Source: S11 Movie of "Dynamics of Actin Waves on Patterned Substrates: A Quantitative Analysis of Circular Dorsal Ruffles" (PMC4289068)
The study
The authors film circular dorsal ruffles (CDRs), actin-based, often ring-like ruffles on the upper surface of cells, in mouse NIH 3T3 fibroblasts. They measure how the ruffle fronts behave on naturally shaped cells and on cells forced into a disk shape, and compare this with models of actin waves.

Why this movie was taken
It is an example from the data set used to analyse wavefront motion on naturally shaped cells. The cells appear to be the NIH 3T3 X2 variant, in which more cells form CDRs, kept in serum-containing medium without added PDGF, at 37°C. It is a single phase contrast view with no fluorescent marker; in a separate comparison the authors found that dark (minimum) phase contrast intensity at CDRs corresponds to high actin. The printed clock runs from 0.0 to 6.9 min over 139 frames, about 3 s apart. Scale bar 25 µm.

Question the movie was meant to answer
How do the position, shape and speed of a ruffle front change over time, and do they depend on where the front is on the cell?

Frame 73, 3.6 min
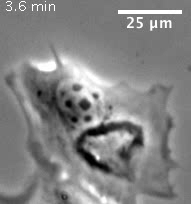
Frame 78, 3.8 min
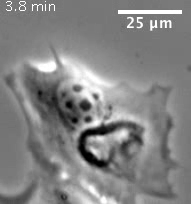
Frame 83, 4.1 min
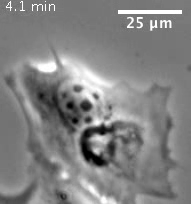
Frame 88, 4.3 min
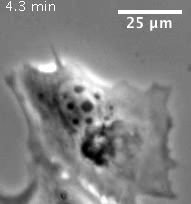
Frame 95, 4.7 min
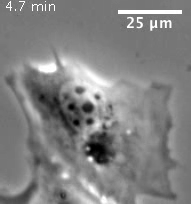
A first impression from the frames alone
One ruffle ends in two ways at once: one half retreats as a dense front, the other fades in place. Seen: the end farthest from the lamella moves inward by several µm while staying very dark, but the cusp, shoulder and lamella-facing nuclear arc pale with little displacement and leave a faint outline of the old rim still visible at about 4.3 min. The boundary between the two behaviours lies near the perinuclear granules. Inference: the two halves were probably in different local states (actin supply, membrane tension, or inhibitor history). The lingering outline may mean that a membrane step relaxes more slowly than its actin. A single global switch to collapse would not produce this split.

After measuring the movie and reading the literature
Ruffle closes unevenly; authors already show this
As one ring-shaped ruffle closes, its far side draws inward as a dark band, while one shoulder of the other side fades where it stands and a paler, patchy front there sweeps in faster; the authors already describe and plot this uneven ending.

Needed tests that cannot be run come first: no movie here images actin and membrane height together, and only one ruffle could be scored, so the cause is untested. A test of the authors' halo explanation inside this ruffle came out against it.

The first reader saw a ring-shaped ruffle end in two ways: the far half draws inward while dark, the lamella-facing half fades where it stands. The split is real in this one ruffle but more mixed, and the authors present it.

On the far side, all 7 sectors from 150 to 240° move inward without paling; their median radius falls from 11.0 to 6.1 µm between frames 56 and 88, after a brief slight paling. On the upper-right shoulder, 3 of 24 sectors pale while shifting 1.0-2.2 µm outward, and a fixed strip at the rim goes from gray 59 at frame 73 to 143 at frame 91. Background and cell-edge drift do not explain this; a slow loss of nuclear sharpness remains.

The rest of the lamella-facing half does not fade in place. Three lower-right sectors pale while moving inward, and a patchy front crosses about 10 µm at 0.17-0.22 µm/s, against 0.06-0.085 µm/s for the left front, although its continuity across pale gaps is partly assumed. The nuclear arc, listed as fading, stays dark until about frame 82-85. The outline left at 4.3 min is mostly a step between a darker inside and a brighter outside.

None of four other movies shows the same clean ending by eye. S2 has an arc that breaks up and is replaced by a new front; S12 keeps a bright halo after its front moves in; S4 divides; S6 does not close.

The paper's Figure 4A-C is this movie. Its caption says that on the right the wavefront becomes unstable and partially decays, giving an asymmetric kymograph. The text links decay to fronts with a pronounced halo, so to tall membrane, and says partly unstable fronts can move much faster. Over 24 sectors, halo does not correlate with paling (Spearman 0.13, p = 0.55). The sectors are not independent and the nucleus contaminates the halo, so this does not refute the paper.

That local state differs around the ring is a reasonable inference, and a uniform collapse is hard to square with the tracks. Actin supply, tension and inhibitor history are untested. What remains unreported is sector detail in a single ruffle, so interest is low.

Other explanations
1. Focus or drift artefact. For: slow fall in nuclear sharpness, late nuclear shift. Against: steady background and left edge; sectors differ at the same moment. About 3%.
2. The fading half simply retreated faster. For: 3 of 24 sectors pale while moving in, and the patchy front at 0.17-0.22 µm/s. Against: 3 of 24 pale without moving in. True for part; about 10% as the full account.
3. Membrane height change (folding or flattening) contributes to the paling. For: residual step, and bright halo in S12. Against: no correlation between halo and paling; no height or actin channel. About 35% as a contributor, compatible with the description.
4. Regional actin supply, tension or inhibitor history (first reader). Not testable in these files; about 25%. S2 Fig shows that dark phase rims overlap actin in fixed-time overlays, but not whether paling is actin loss.

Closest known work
Nearest: PMC4289068 (source; opened, passages read). Same: the same ruffle, with stable reversal on one side and unstable, partly decaying, faster front on the other. Differs: two perpendicular kymographs rather than sector tracks, and no residual step. PMC5481797 (opened, passages read): later study by some of the same authors; fronts that reverse, contract and collapse, and wave instability that breaks up the ring; no half-and-half ending in the passages read. PMC3080874 (opened, passages read): ruffle shrinkage and a curved-activator model; the source paper says its rings have local instabilities. PMC4373947 (opened): correction to Fig. 2 only. Left as new: only the sector detail and the residual step in one ruffle.

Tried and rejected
Halo as a predictor of which sectors decay: no correlation with paling, so my earlier statement of weak support is withdrawn. First angular kymographs had a poor centre and a global-minimum tracker that jumped to dark areas outside the ring; replaced. A first-minimum detector gave false positions; replaced by dynamic programming. Right-hand minima after about frame 82 pick up the central collapsed mass and were not used. Halo persistence in S12 by radial maximum: brightness contrast is about 30-57 at frame 230 and falls to 18-35 by frame 240 and 10-24 by 250, but several positions sit on the search limit, so position is not established and only persistence is used. Missing tests that cannot be run: joint actin and membrane-height imaging; many ruffles.

